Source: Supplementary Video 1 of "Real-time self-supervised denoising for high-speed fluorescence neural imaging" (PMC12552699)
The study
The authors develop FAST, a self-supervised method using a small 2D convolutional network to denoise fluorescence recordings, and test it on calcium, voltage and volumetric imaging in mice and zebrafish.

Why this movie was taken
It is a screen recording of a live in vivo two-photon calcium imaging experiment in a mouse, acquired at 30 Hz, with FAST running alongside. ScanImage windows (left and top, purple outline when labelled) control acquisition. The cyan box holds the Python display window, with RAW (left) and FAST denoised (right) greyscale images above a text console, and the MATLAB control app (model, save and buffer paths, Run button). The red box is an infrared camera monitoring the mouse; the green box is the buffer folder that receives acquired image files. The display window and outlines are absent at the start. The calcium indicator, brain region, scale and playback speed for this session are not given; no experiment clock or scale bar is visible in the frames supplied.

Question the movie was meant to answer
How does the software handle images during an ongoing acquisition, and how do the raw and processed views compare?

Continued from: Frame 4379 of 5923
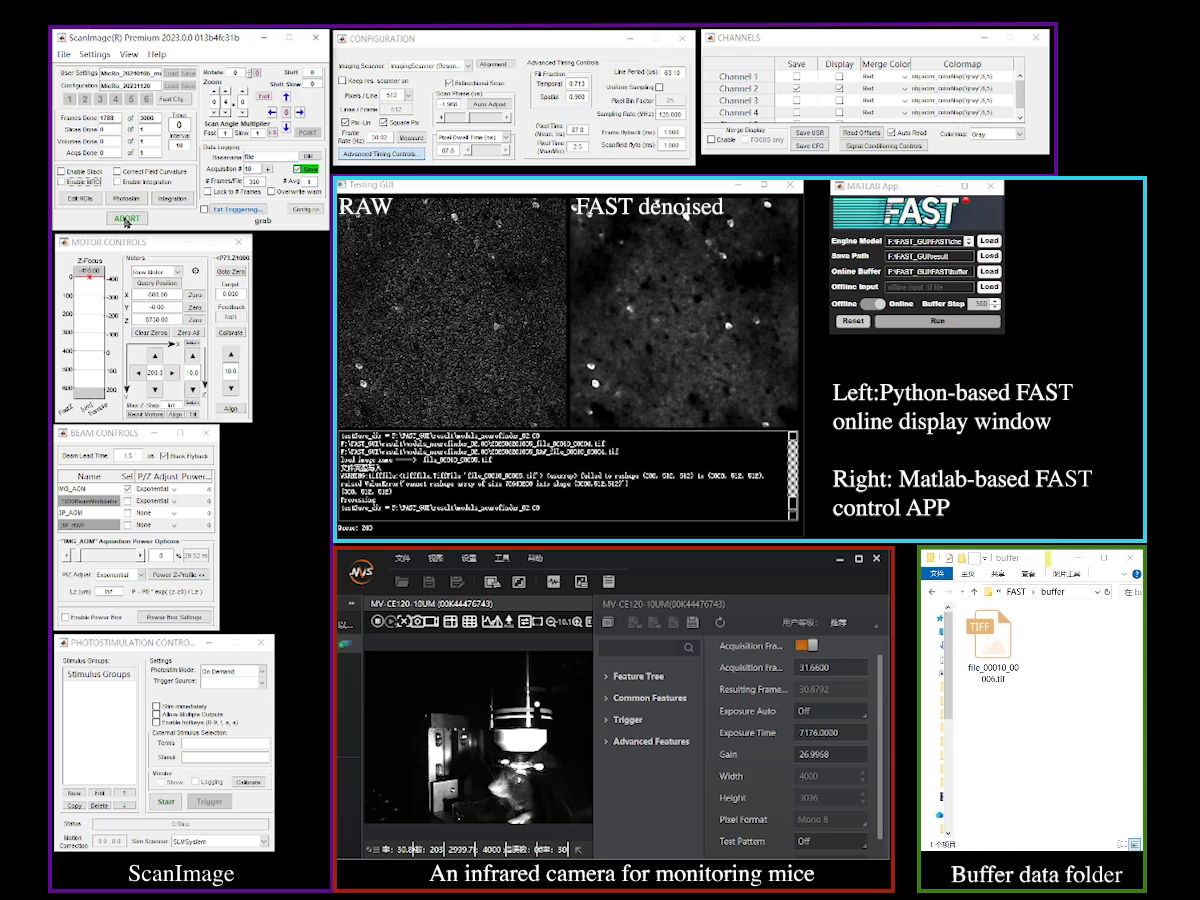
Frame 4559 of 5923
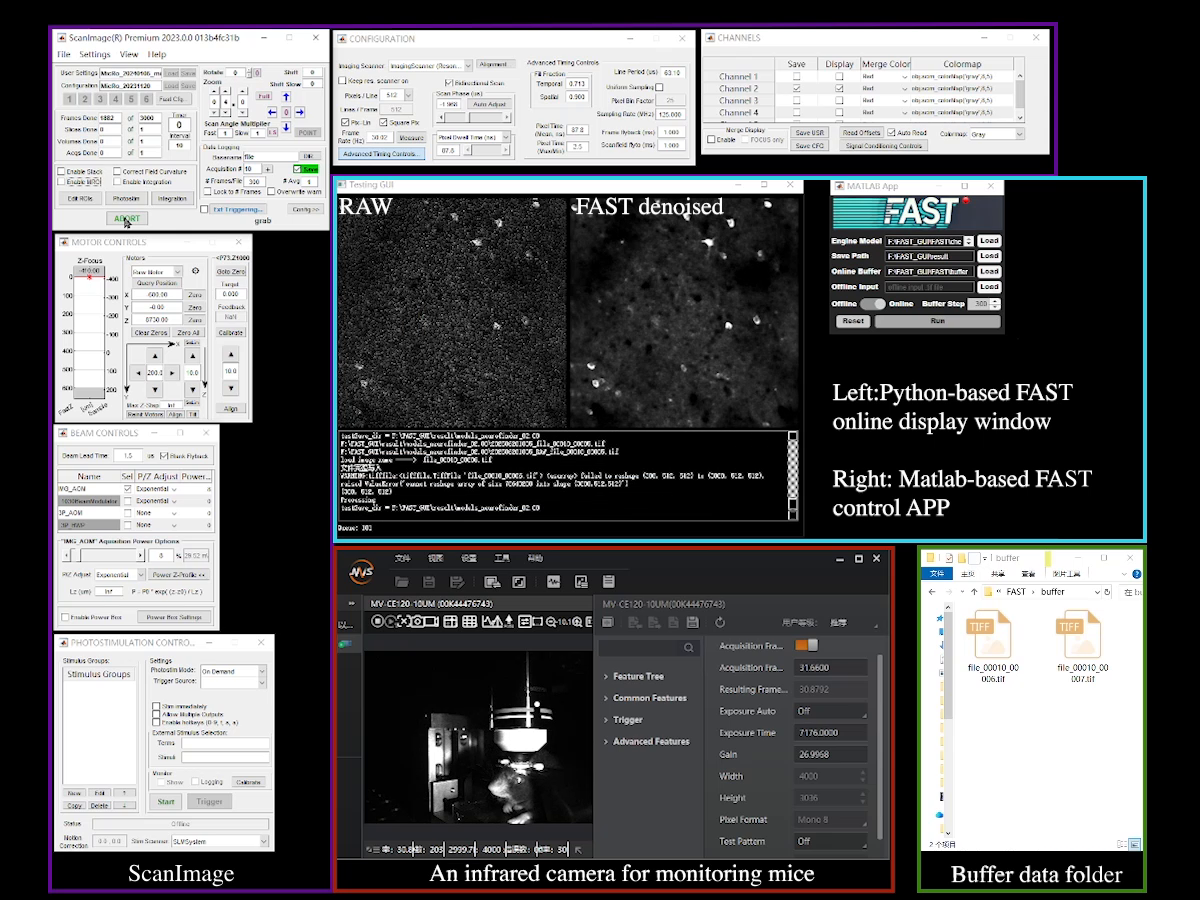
The irregular neuron near the top of the field is strongly active again. Its soma and tapered process are bright from just after the start to the end, with a matching RAW spot, which supports calcium filling a real proximal dendrite and not a denoising artefact. It appears to switch on at once, but this is where the display passes from the fourth to the fifth block and about 2 s of activity is probably not shown. Several other cells jump at the same instant, so the speed of the onset is unknown. The plateau afterwards fits continued firing or slow indicator unbinding.

The upper soma of the lower pair is much dimmer after the same join, stays low for a time and then recovers to nearly its earlier level by the end, while its partner begins a slow decline. The neuron inside the right-edge cell, the right-edge cell and a soma near the top right all gain signal. Such independent changes again point to cell-by-cell activity over focus drift. The neuropil's averaged RAW signal varies by only 2–3%.

ScanImage advances from 1788 to 1882 and a seventh file opens. The queue falls to about 180 as the fifth block ends and the sixth is loaded; if entries are frames, this activity is roughly 19–21 s old, so the posture in the infrared view cannot be matched to it by eye.

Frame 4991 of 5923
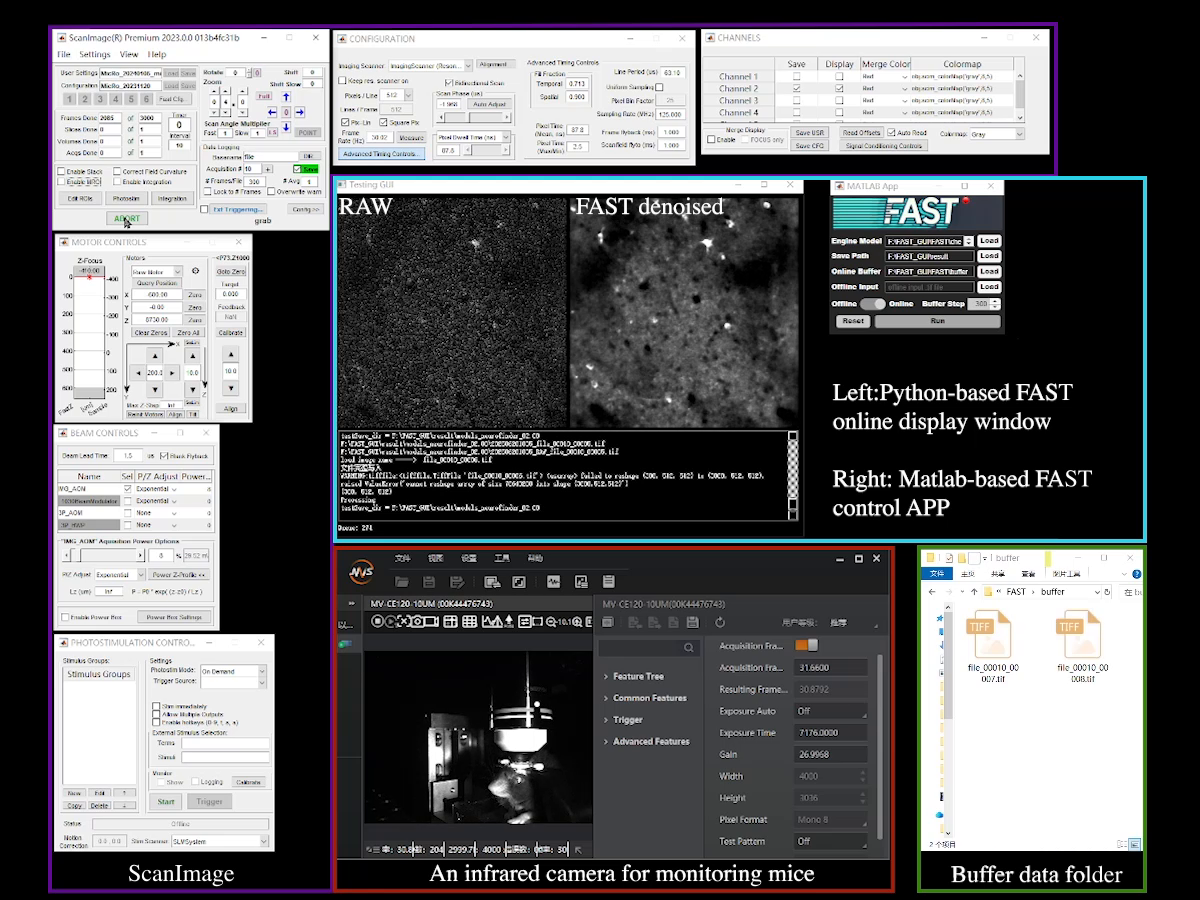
Most of the bright neurons lose calcium in this interval. Both cells of the lower pair, the right-edge neuron, its inner neighbour and several top somata all decline, and RAW shows the same falls, to between a third of their starting signal and nothing. Spiking has probably slowed in many cells, so extrusion and indicator unbinding exceed calcium entry. The irregular top neuron is the exception: it peaks before mid-interval, shows its tapered process clearly, and remains the brightest cell to the end. A small soma toward the upper left and one in the lower field rise late.

The denoised neuropil doubles in brightness from mid-interval, yet the RAW signal averaged over the same tissue rises only about 7–8%. As the bright somata fade, FAST's panel is rescaled and lifts the dim mesh, so the calcium rise in axons and dendrites is small at most.

The whole field also shifts sideways, by about a tenth of a soma's width, near mid-interval and stays shifted until close to the end. A slight axial displacement with it could add to the shared fading, though some cells rise at the same time.

The queue ends near 271 as an eighth file opens. If entries are frames, this activity is about 21–23 s old.

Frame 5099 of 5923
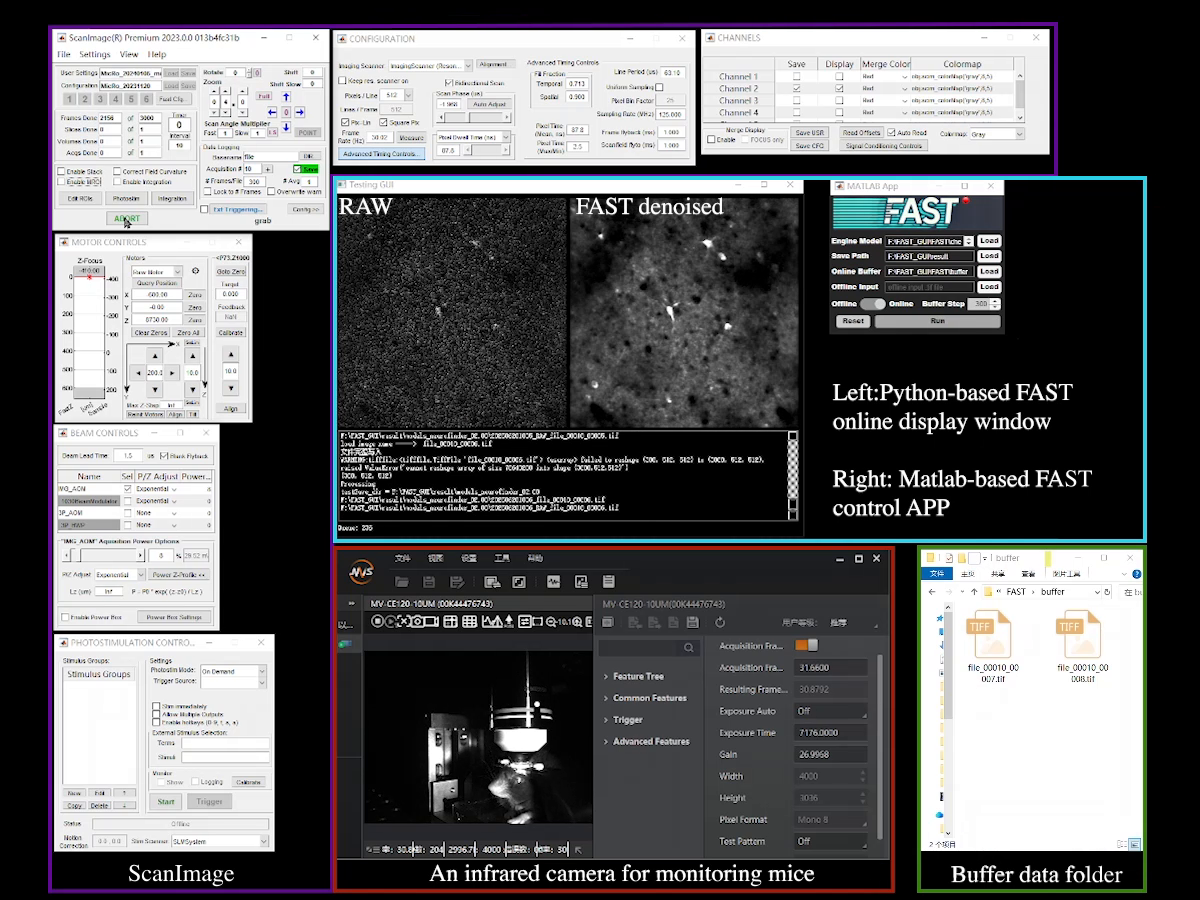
A neuron near the centre of the field is suddenly loaded with calcium at the end of this interval. Its soma and tapering processes, probably proximal dendrites, go from indistinct to among the brightest structures, and a matching RAW spot supports real photons. A burst of spikes opening voltage-gated calcium channels is the likely cause. Its speed cannot be read here, because the cell appears exactly where the display passes from the sixth block to the seventh and about 2 s of activity is probably not shown. At the same moment one top soma gains signal and another, near the top right, drops out.

The irregular top neuron and the neuron inside the right-edge cell stay bright in place, arguing against a focus shift.

The denoised neuropil climbs further through the interval and then falls by about a third just as the central neuron appears. The RAW signal averaged over the same tissue does not fall at all, so rescaling to the newly bright cell explains the drop. The dramatic brightening before it is explained mainly the same way, with few bright somata left to set the scale.

The queue drains from 271 to about 240 as the sixth block finishes, while ScanImage advances from 2085 to 2150, so the activity now shown is roughly 20–22 s old.

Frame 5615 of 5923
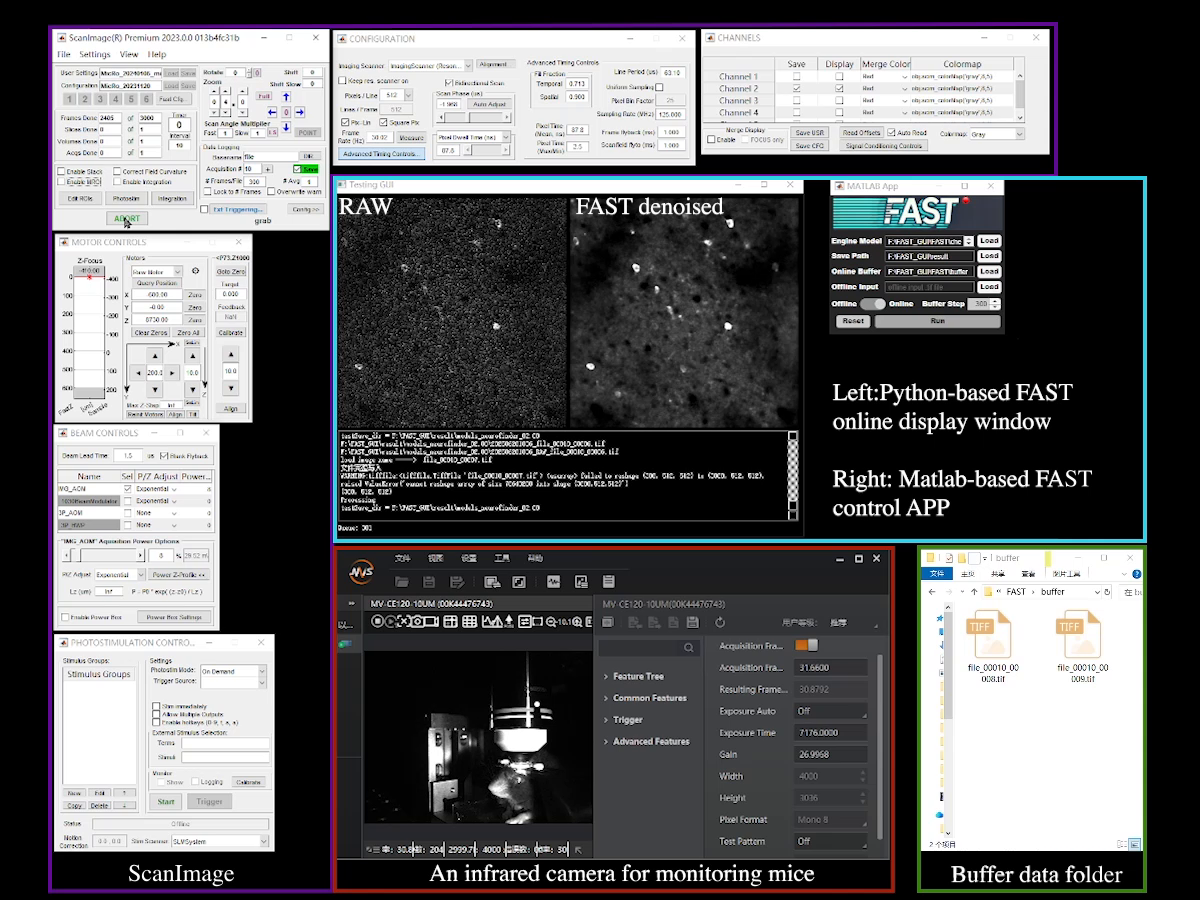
Calcium passes from one group of neurons to another. The central neuron keeps its soma and tapering processes bright early on, then loses about two-thirds of its RAW signal over roughly 6 s of recorded time. This gradual decline fits calcium clearance and indicator unbinding after a burst, perhaps slowed by further spikes. The irregular top neuron fades almost completely, then fires again late in the interval.

Meanwhile the large soma of the upper-left cluster, a soma near the top right, the upper cell of the lower pair and the neuron inside the right-edge cell all brighten strongly from about mid-interval, with RAW counterparts, and a smaller soma beside the upper-left one follows. Their close timing suggests shared input to a scattered group. The lower cell of the pair, long its steady partner, had already faded and now sinks into the neuropil, so its persistent signal was not simply strong labelling. Exchanges among fixed cells favour separate firing over sideways motion.

The denoised neuropil stays bright until mid-interval, then dims by about half as these somata light up. Averaged RAW falls only about 3–4%, so the dimming is almost all display scaling.

ScanImage reaches 2405, with the seventh block still processing and the queue easing to about 301 after a peak near 325, so if entries are frames this activity is about 22–24 s old.

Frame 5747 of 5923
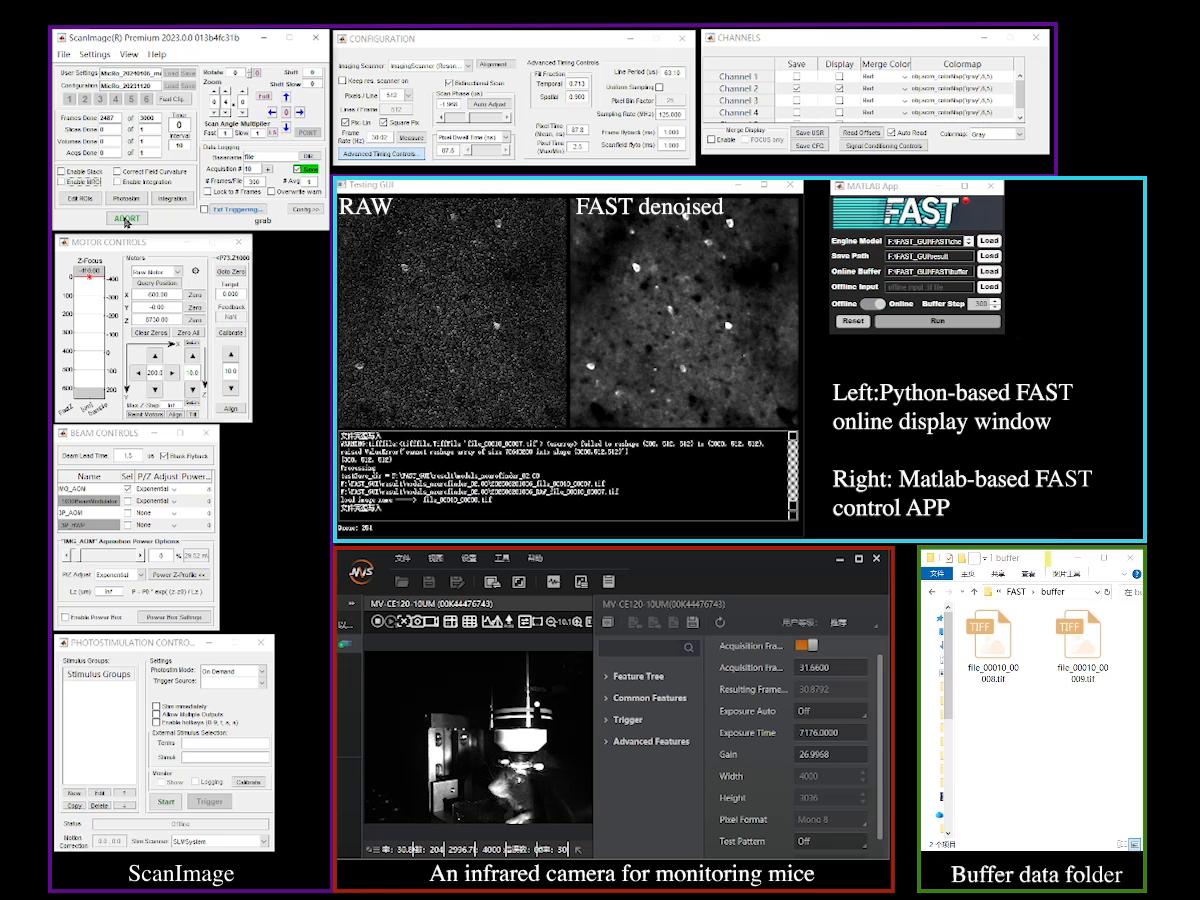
Calcium is draining from some of the recently active neurons while others keep theirs. The upper cell of the lower pair loses about 40% of its RAW signal and ends as a fainter spot. The smaller, lower-right member of the upper-left cluster falls by about two-thirds, and the irregular top neuron by half, while the large upper-left soma and the neuron inside the right-edge cell stay bright in both RAW and FAST. Spiking has probably slowed in the fading cells, so extrusion and indicator unbinding now exceed calcium entry. A soma at the top margin brightens over the same time. Such selective changes in cells that keep their positions fit separate firing better than sideways motion.

The denoised neuropil brightens modestly and its fixed dark gaps sharpen as these somata dim. The RAW signal averaged over the same tissue changes by only about 1%, so this is display scaling with no measurable shared calcium rise.

ScanImage advances from 2405 to 2487 while the queue drains from 301 to roughly 257. The seventh block finishes and the eighth is loaded. If entries are frames, these changes spanned about 1.5 s of brain time and lie roughly 23–25 s in the past.

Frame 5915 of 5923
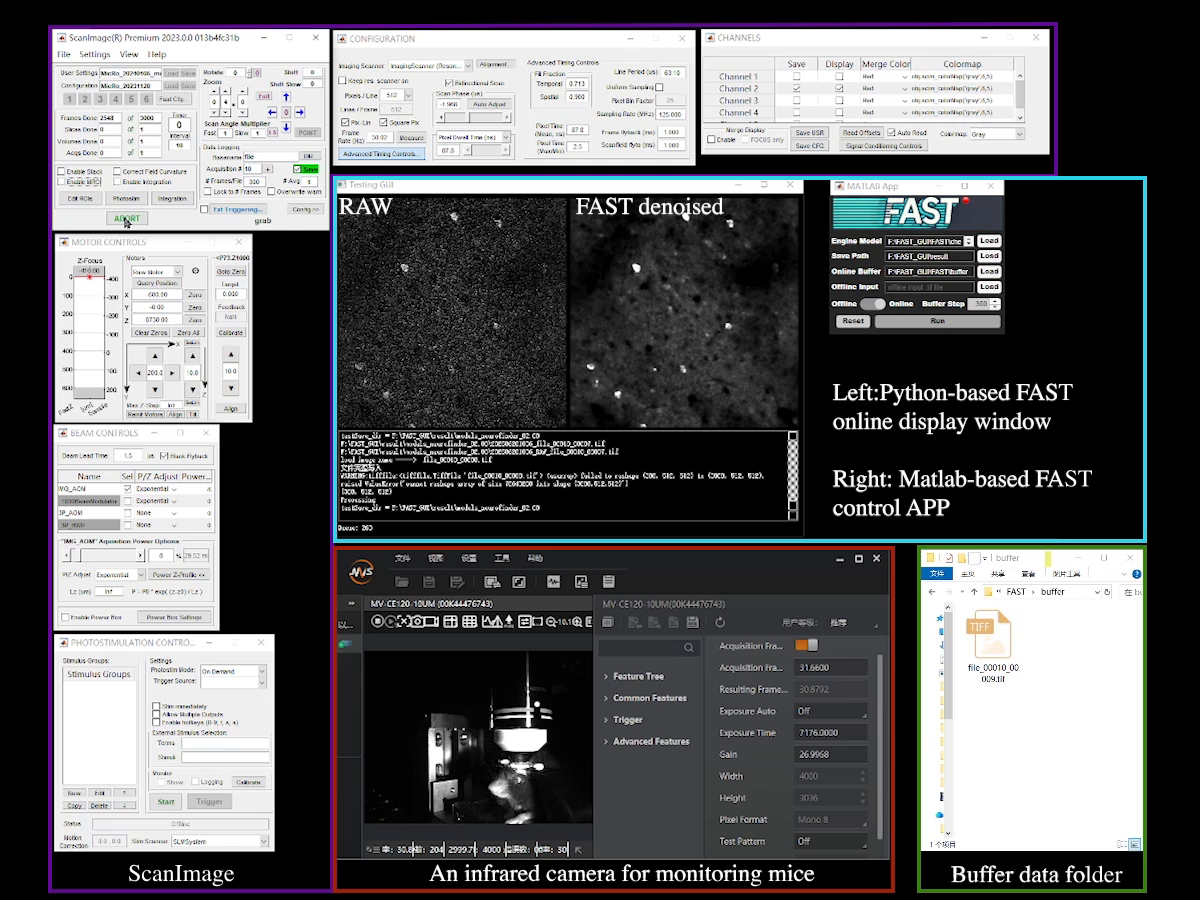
Calcium returns to a local group in the lower field while some of the strongest cells hold their load. In the second half of the interval a soma beside and below the lower pair lights to about three times its starting signal, clear in RAW as well as FAST. The long-silent lower cell of the pair also rises, more weakly, with a faint RAW counterpart. This fits renewed spiking and calcium entry, and suggests that the pair cell's earlier sinking was a pause and not lost indicator. The large upper-left soma and a soma at the top margin brighten further, while the neuron inside the right-edge cell weakens but remains visible. The central neuron fades further.

One join between blocks falls before mid-interval, where about 2 s is probably not shown, but the lower-field rises come after it and are real in recorded time. The neuropil's averaged RAW signal stays within about 2%, so these changes report local activity and not whole-field scaling.

ScanImage advances from 2487 to 2548 of 3000, so the neurons are still being sampled, with the eighth block in processing and the ninth file filling. If queue entries are frames, these events are about 22–24 s old: the display lags behind the brain even though denoising runs during acquisition.

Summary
The awake, head-fixed mouse's neurons carry an unnamed calcium indicator, so fluorescence reports calcium entering during spiking and its slower clearance. Two-photon scanning samples them at 30 Hz, writing blocks of 300 frames (about 10 s) that FAST denoises during acquisition.

Times below are ScanImage counts divided by 30; displayed events happened earlier. At about 6 s (movie frame 1103) the neurons were sampled but unseen. By about 14 s (frame 1583) somata appeared over dimmer neuropil. Until about 85 s (frame 5915), small groups and single neurons brightened, held for seconds and faded while others stayed bright. A right-edge neuron sank while its inner neighbour stayed active by about 60 s. Both cells of the lower pair lost calcium by about 70 s (frame 4991) and later recovered, the upper strongly and the lower only partly. A central neuron appeared fully lit at about 72 s, at a join between blocks that hid its onset, then faded. Near-fixed positions and opposite changes favour separate firing over sideways motion or focus drift. The neuropil changed little: its averaged RAW signal varied between about 36 and 42 grey levels, while the denoised view swung threefold, mostly through display scaling. Acquisition was unfinished at 2548 of 3000 frames.

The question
The movie answers this partly. FAST waits for a complete file, denoises it and queues images while scanning fills the next: frames 1103 and 1523 show failed reads before success, and later frames show successive blocks processed. Display, not denoising, appears limiting: queue peaks rose from about 157 to 325. Each block added only about 240 entries, and many cells jumped together at block joins (frames 2281, 2981, 3681, 4391, 5101), so about 2 s per block was probably not displayed. If entries are frames, the delay rose from about 14 s to 22–24 s, so this is processing during acquisition rather than an immediate view.

RAW shows bright somata through shot noise; FAST also reveals neuropil texture, dim somata and recurring dark gaps (frames 1883, 3143, 4559, 5915). RAW traces rise and fall with FAST in the cells measured, but FAST's panel is rescaled to its brightest cells, so brightness cannot be compared across time in it. Without ground truth, accuracy for faint signals remains untested.

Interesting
First, nearby somata sometimes brightened together, as at the top of the field (by frame 2531) and in the upper-left cluster (by frame 3755). This could mean shared input or local coupling. My confidence is moderate for co-activity, low for its cause. Test with RAW trace correlations against shuffled data, leaving out the block joins, then targeted photostimulation.

Second, several neurons held calcium for seconds, yet the lower pair and right-edge cells later faded, some recovering. Sustained firing or slow indicator decay could produce these plateaus; chronic calcium overload looks less likely. I am fairly sure of the fades, unsure of the spiking. Simultaneous cell-attached recording would decide.

Third, the mouse moved its forepaws in bouts (frames 561–851, 1161, 2401 and 3311–3541), and many neurons faded while the field was shifted by about a tenth of a soma (frames 4700–5000). Movement could change firing, displace the brain slightly, or do both. Allowing for the display delay, I found no firm match between bouts and activity, so confidence is low. Align the saved, motion-corrected frames with the infrared video at full rate, at fixed intensity limits.

